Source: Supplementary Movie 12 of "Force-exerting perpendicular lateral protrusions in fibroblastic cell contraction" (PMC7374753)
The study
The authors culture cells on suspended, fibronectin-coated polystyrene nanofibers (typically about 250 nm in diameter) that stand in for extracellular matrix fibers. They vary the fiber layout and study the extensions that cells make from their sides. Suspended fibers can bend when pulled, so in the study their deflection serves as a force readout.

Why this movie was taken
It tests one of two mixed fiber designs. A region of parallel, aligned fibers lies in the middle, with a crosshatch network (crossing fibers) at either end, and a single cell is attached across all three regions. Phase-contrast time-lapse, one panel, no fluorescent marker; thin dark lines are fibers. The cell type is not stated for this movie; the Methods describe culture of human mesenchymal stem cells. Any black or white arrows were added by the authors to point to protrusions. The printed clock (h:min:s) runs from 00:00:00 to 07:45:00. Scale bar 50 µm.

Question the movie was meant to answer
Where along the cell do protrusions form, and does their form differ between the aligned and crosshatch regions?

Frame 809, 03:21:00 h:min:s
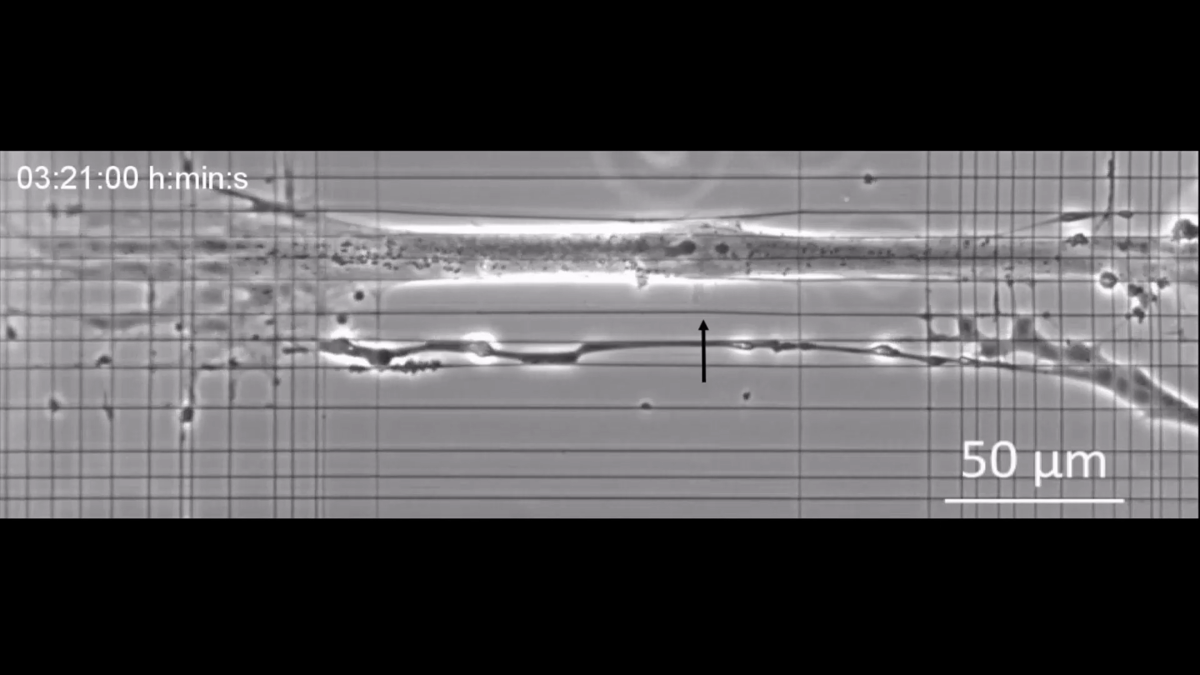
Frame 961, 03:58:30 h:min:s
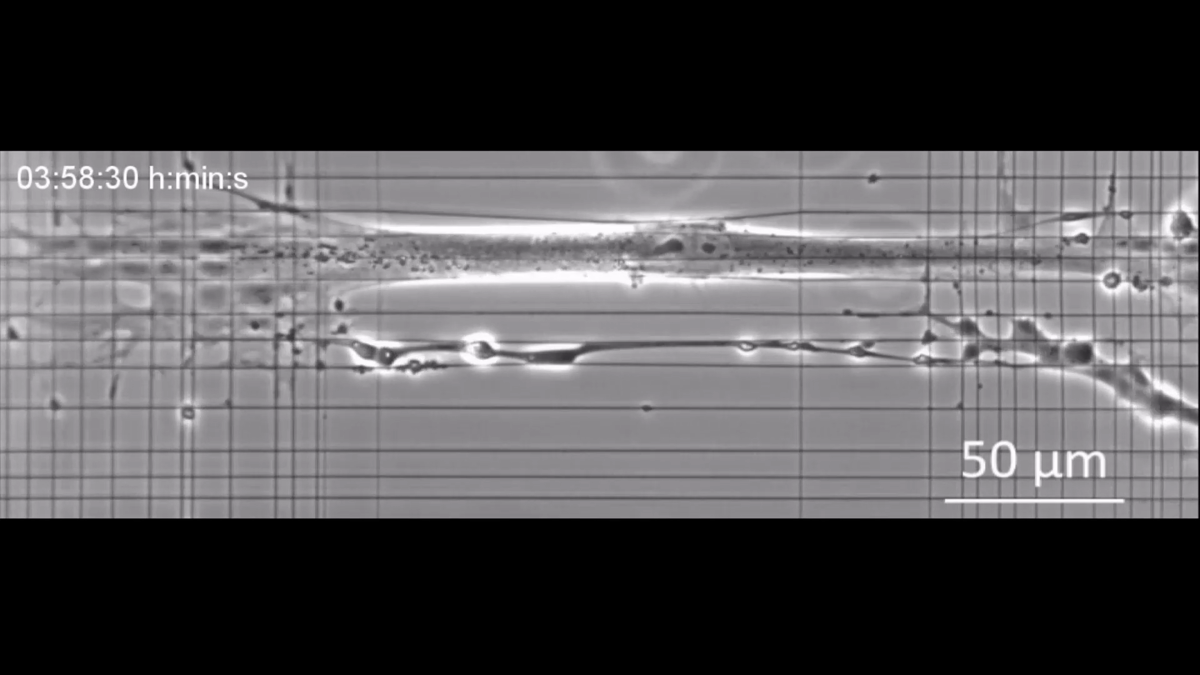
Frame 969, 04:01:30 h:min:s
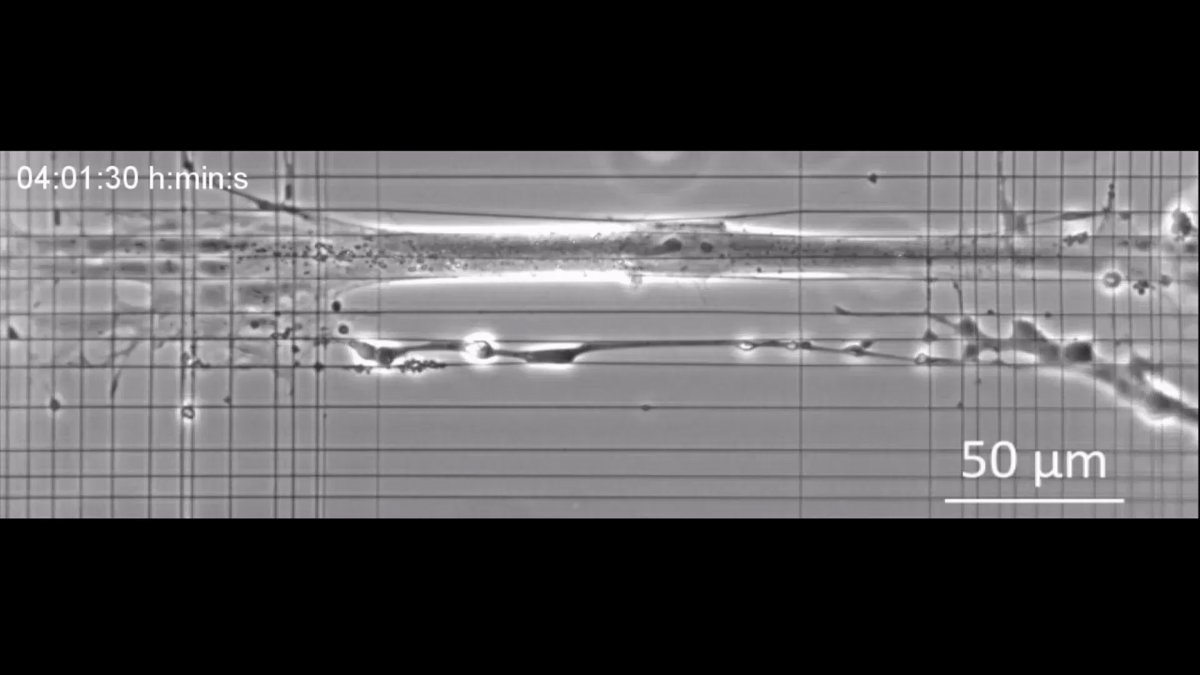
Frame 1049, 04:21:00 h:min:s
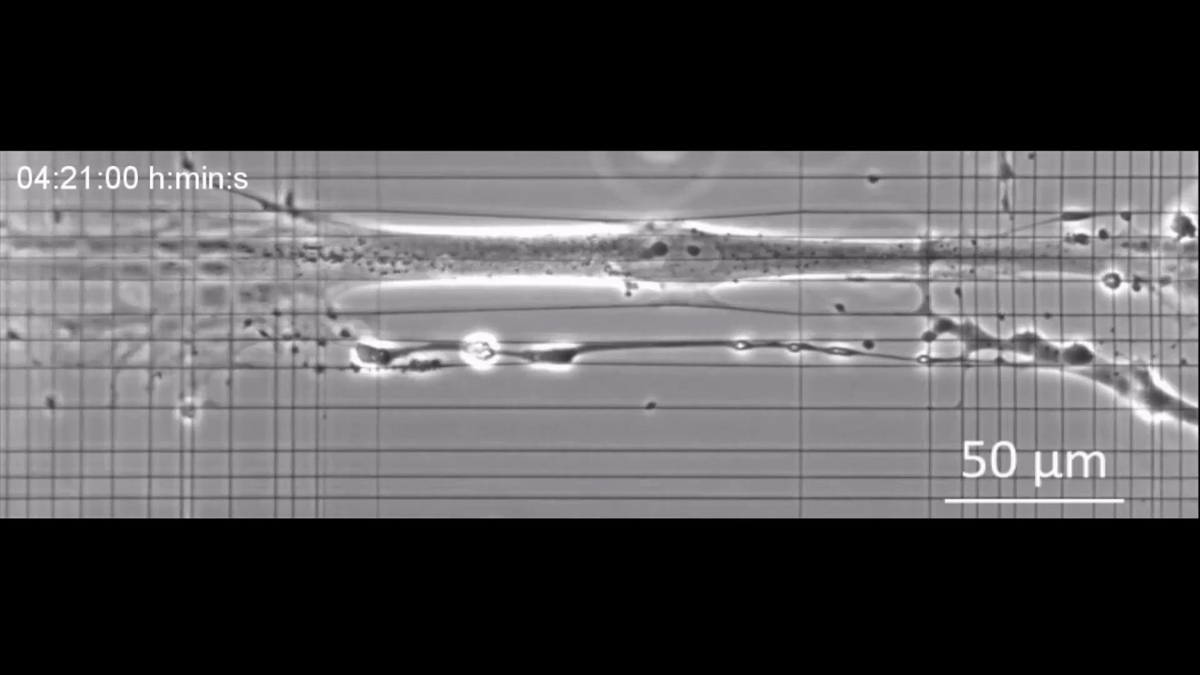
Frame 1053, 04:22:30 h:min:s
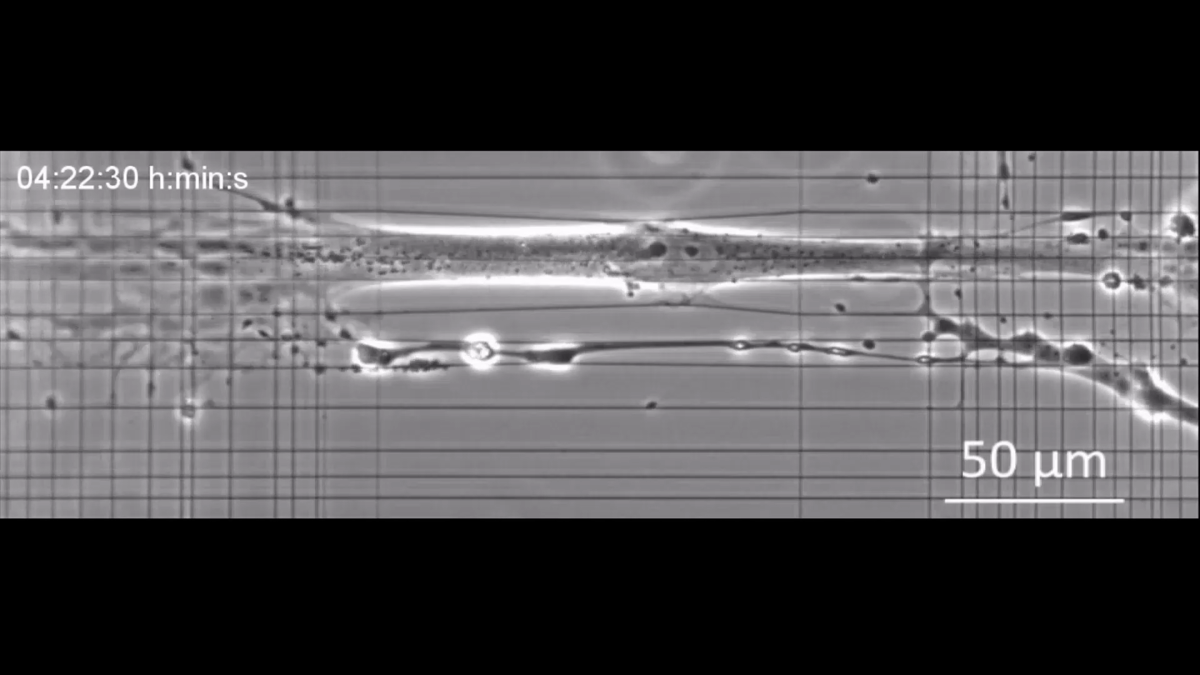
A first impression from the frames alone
An earlier particle leaves its fiber and crosses the gap to the cord. Seen: the right-hand of two dots that had been fixed on the parallel fiber looks tilted by about 184 min, sits just above the fiber by about 200 min, is higher at about 211 min, is close under the cord by about 225 min, and is no longer distinct by about 238 min. The left-hand dot stays on its fiber over the same time, so stage drift or focus does not explain it. Inference: a hidden tether, or a filopodium-like thread from the cord, hauled it in. This would be lateral probing and retrieval by a process that looks passive. The notes do not report it.

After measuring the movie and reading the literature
Small blobs drawn across gaps to a cell
In one movie, three small dark blobs beside a thin, shrinking cell strand were slowly drawn into it, two of them across open space; one was seen to form from the strand's own side protrusion, so they are more likely returning pieces of the cell than captured particles, though this is untested for the other two.

Limits first. This is one cord in one movie, without a label; whose membrane the blobs are, and what pulls them, could not be tested.

The movement is real. The right dot sat still for about 165 min, tilted toward the cord near 174 min, stretched into a teardrop with its foot on the fiber, let go, and rose faster and faster until it merged with the cord at about 229 min. It took 20 steps up and 2 down, against 20 and 20 while fixed. Drift, focus and random motion do not explain this.

The left dot, offered as the fixed control, later makes the same journey, from about 255 to 432 min. There a thread is plainly visible between blob and cord. For the right dot only a faint line appears after averaging. It is nearly absent before the tilt, but it points 10-19 degrees away from the path taken and is lost in the final stretch. A hidden tether is thus shown for one dot and only suggested for the dot in question. The left dot also dipped slightly away from the cord before rising, which I cannot explain.

What are the blobs? One of three answers. At about 14 min a ruffle runs from the cord along a vertical fiber, lands on the next fiber, rounds into a blob and is drawn back over the next hour. That blob is the cell's own material, though it returned beside a fiber rather than through open space. By inference, the two dots are older deposits of the same kind. This favours withdrawal of a stuck protrusion over probing and retrieval of a particle, but does not exclude the latter.

In Movie 11 a retracting cell leaves a strand to a fiber, and a bead on it travels about 28 µm in about 22 min toward the cell while a nearby dot stays put. The strand's far lump stays on the fiber, so a swelling moving along a thread is a live alternative. No crossing was seen in Movies 16, 15 and 1, the last two only lightly sampled.

Fig. 5, which shows this experiment, and the passages searched do not mention it. The closest paper opened reports, on similar fibers, broken nanotubes retracting into a parent cell and bulges moving along threads. What remains new is the parking on a fiber, the long delay and the slow return, in two blobs. I judge it a new case of a known kind.

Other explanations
1. Foreign particle caught and hauled by a filopodium or pre-existing thread (first reader's view). For: thread and directed motion; origin of 2 of 3 blobs not filmed. Against: in the sampled frames viewed no probe was seen extending to a dot before departure; the one blob with a filmed origin came from the cell. About 0.17.
2. Swelling or cargo travelling along a persisting thread (gondola-like). For: a small swelling lies higher on the left thread at frames 1281-1361; a faint trace remains below the right dot; in Movie 11 a bead moves on a strand whose far lump stays on the fiber. Against: both dots began as the part fixed to the fiber. About 0.15.
3. Brownian drift, flow, focus or stage shift. Against: 20 up/2 down versus 20/20 when fixed; the blobs moved at different times; fibers shifted only 2-4 px. About 0.02.
4. A different particle under the cord. Against: track and frame-by-frame view. About 0.01.

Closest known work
PMC9030013 (opened, passages read): cells on suspended polystyrene nanofibers. Same: stretched nanotubes thin and break, and the remnant retracts to a parent cell, sometimes slowly over a few minutes; gondolas (bulges) move along suspended threads. Differs: threads join two cells, not cell and fiber; no blob parked on a fiber; minutes rather than about 50-180 min. Left as new: parking on a fiber, delayed release, and slow return across a gap, in 2 blobs of one movie.
Seen as search openings only: PMC9950420 and PMC7617726 (migrasomes, swellings on retraction fibers; no return to the parent in the text shown); PMC6689027 (filopodia under pulling force through fibronectin beads); PMC6334941 (theory of solid bodies moving along membrane tethers).
From memory, not opened: filopodia reeling beads into macrophages (a lead only).

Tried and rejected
Two tracker versions failed from wrong start coordinates; the third recovered the visible crossings. Fiber bending under the right dot: flanking columns show none above about 0.1 µm, but the column under the dot is contaminated, so this says nothing about a tug. Right-dot thread test at frames 833-870: nothing found. Angle check: faint line and path disagree by 10-19 degrees. Stage drift rejected. First Movie 11 measurement crashed and was redone. Movie 16: three isolated dots shifted at most about 8 px with no crossing, a weak negative control since stage drift there was not measured and no thread tested.

